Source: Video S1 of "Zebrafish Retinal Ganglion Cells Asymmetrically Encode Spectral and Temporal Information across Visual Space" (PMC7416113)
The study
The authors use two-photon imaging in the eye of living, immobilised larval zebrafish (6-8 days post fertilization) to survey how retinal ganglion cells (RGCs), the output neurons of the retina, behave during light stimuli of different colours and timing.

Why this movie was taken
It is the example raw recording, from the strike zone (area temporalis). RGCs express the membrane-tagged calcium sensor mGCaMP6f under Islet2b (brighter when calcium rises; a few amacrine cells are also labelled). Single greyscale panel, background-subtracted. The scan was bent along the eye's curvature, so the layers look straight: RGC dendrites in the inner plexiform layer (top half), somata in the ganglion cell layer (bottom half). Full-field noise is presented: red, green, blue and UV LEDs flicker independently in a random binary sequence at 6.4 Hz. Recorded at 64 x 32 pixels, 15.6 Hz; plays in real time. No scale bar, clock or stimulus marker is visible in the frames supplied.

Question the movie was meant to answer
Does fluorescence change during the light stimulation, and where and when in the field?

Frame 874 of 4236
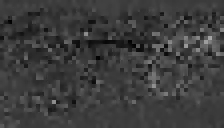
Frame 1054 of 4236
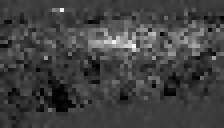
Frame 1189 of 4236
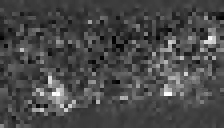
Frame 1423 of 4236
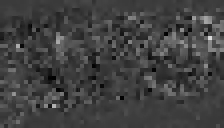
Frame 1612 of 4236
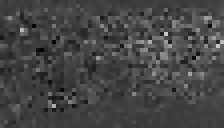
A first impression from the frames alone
Neighbouring dendrites at one depth occasionally take opposite signs under full-field light. Seen: at 874 the middle is low and the end raised. At 2233 and 2629 the relation reverses, with a raised spot or stretch in the middle beside a low end, and at 4231 the middle is raised while the far edge lags. The earlier notes found the two regions usually move together. Established: the stimulus is the same everywhere in space. Inference: a minor share of the drive is local, perhaps a steep change in colour weighting or response delay between adjacent cells within the strike zone. Rotation or tilt of the eye could alternately defocus one side.

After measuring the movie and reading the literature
Neighbouring retinal dendrites answer flickering coloured light unequally
Under light that is identical everywhere, two neighbouring stretches of one dendrite layer in a zebrafish eye brighten mostly together but sometimes unequally; the likeliest but untested reason is that different nerve cells, weighting the colours differently, lie side by side, as one figure of the paper already shows.

The decisive tests, regressing the difference on each LED and repeating the sequence, cannot be run with the supplied files. What follows separates what is seen from what is inferred, for one movie of one fish.

Seen. Two stretches of one dendrite layer move mostly together (r=0.84), yet their difference is reproducible between interleaved pixels (0.93). In the quieter part, 18 of 236 strong frames have opposite signs about the mean; one shared signal plus measured noise gives none in 500 simulations. Of the four named frames, the brighter side is as described in 4 of 4, but only 873 is a clear opposition; at 2233 both are low. Against a near-resting reference opposites fall to 1 of 302, partly by construction. Unequal activation is shown; calcium falling in one stretch while rising in its neighbour is not.

Is it the eye moving? Shift and tilt scores explain 3% of the difference, and injected half-pixel tilt is recovered at r=0.88 while inducing negligible regional change. Uneven defocus is harder: a side-to-side gain score correlates with the difference (r=0.29) and could be large enough. That score also tracks ordinary activity, so it cannot decide. Against defocus, similarity to the end dips and recovers along the band, and a spot beyond the middle's far side sides with the end while its neighbours do not. A stalk and soma-like patch under the end also follow it, although their raw correlation with the middle remains positive.

Inferred, about 75%: different cells with different weighting lie side by side. Figure 1 of the source, same recording by its legend, plots a larger blue kernel for ROI 4 (middle) than ROI 5 (end), with similar timing, and its strike-zone clusters overlap in depth. With four independent LEDs, unequal weights must give moments when one stretch leads. But weights read by eye predict r about 0.95, against 0.70 measured (0.75 noise-corrected). Colour alone, as printed, may not suffice; thresholds, mixed processes, defocus or approximate registration could fill the gap. Half-second lags are excluded, shorter ones untested.

The paper states the diversity and plots the kernels; in the passages and figures examined it never shows these moments. Bipolar- and amacrine-cell studies of the same eye report regional colour diversity upstream. The other movies opened are averaged maps and cannot test repetition. What is left as new is a description of timing that follows in kind from published kernels: real, expected, and of low interest.

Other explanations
1. Uneven defocus across the field (about 10% as main cause; not excluded).
For: disturbed stretch at frames 1050-1350. A side-to-side gain score built outside the band correlates with the difference (r=0.29, p about 1e-8), and adding gain terms raises cross-validated R2 from 0.03 to 0.11. A synthetic defocus of that form can induce up to 21 grey levels at the end, enough in size.
Against: the same gain scores also predict plain activity (R2 0.48 middle, 0.70 end), so they are contaminated by genuine calcium in the stalks. The pattern is patchy, a single spot sides with the far end, and opposites are no rarer-to-commoner in proportion to soma disturbance than 7/115 against 11/121.

2. Eye shift, rotation or stretch (about 3%).
Against: vertical tilt score against the difference r=-0.01; all shift/tilt terms together R2=0.03. Control: injected tilt is recovered at r=0.88 for 0.5 pixel and 0.33 for 0.1 pixel, and 1 pixel induces under 1 grey level of regional change against a difference SD of 14.6.
For: a weak horizontal stretch score, r=-0.13, p=0.013. Limit: the structure map was the temporal SD, since background is subtracted. An earlier left-side predictor gave R2 0.01-0.02, with a weak control (median 0.08, best 0.53).

3. Response delay (about 10% as a major contributor). Middle-end correlation at one kept frame either way is only 0.04-0.11 and Figure 1H kernels look similarly timed. Delays under half a second are untested.

4. Noise: under 1%. Mean subtraction, however, makes much of the apparent 'opposite sign'.

5. Depth mixing of a thin line and a diffuse band: 873 shows a thin dark line, but middle-end r within single depth bands is 0.79-0.83, close to the whole band. Not the sole cause.

6. Stimulus-independent activity private to one cell group: about 10%, untestable here.

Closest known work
PMC7416113 (source, opened) is nearest. Same: recording, full-field noise, ROIs 4 and 5 with different spectral kernels, broadly stratifying strike-zone clusters. Left as new: only the moment-to-moment description of unequal activation in 1 movie, which follows in kind from those kernels.
PMC8669161 (opened, passages). Same: larval zebrafish in vivo, widefield spectral light, 29 bipolar-cell clusters, many regionally biased. Differs: presynaptic terminals and flashes; no comparison of stretches of one stratum in the passages read.
PMC7619013 (opened, passages). Same: full-field colour responses differ by retinal region and amacrine cells alter bipolar colour tuning. Differs: central versus peripheral, not neighbours in one scan, not RGC dendrites.
PMC7383236 (abstract only, not opened): UV-cone specialisation in this eye area.

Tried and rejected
- Noise: rejected (0 opposites in 500 simulations against 18).
- Eye shift or tilt: rejected as main cause, R2 0.03 with injected control.
- Uneven defocus: NOT rejected; score r=0.29, contaminated by activity.
- Smooth gradient along the band: rejected.
- Confinement to frames 1050-1350: rejected, 18 opposites remain later.
- Half-second lag: rejected; shorter untested.
- Pure depth mixing: rejected as sole cause.
- Slow drift or bleaching: difference autocorrelation 0.065 at one kept frame.
- Link to soma 6: difference correlates only weakly, r=0.14, p=0.007.
- LED correlation and identical repeats: could not be run.

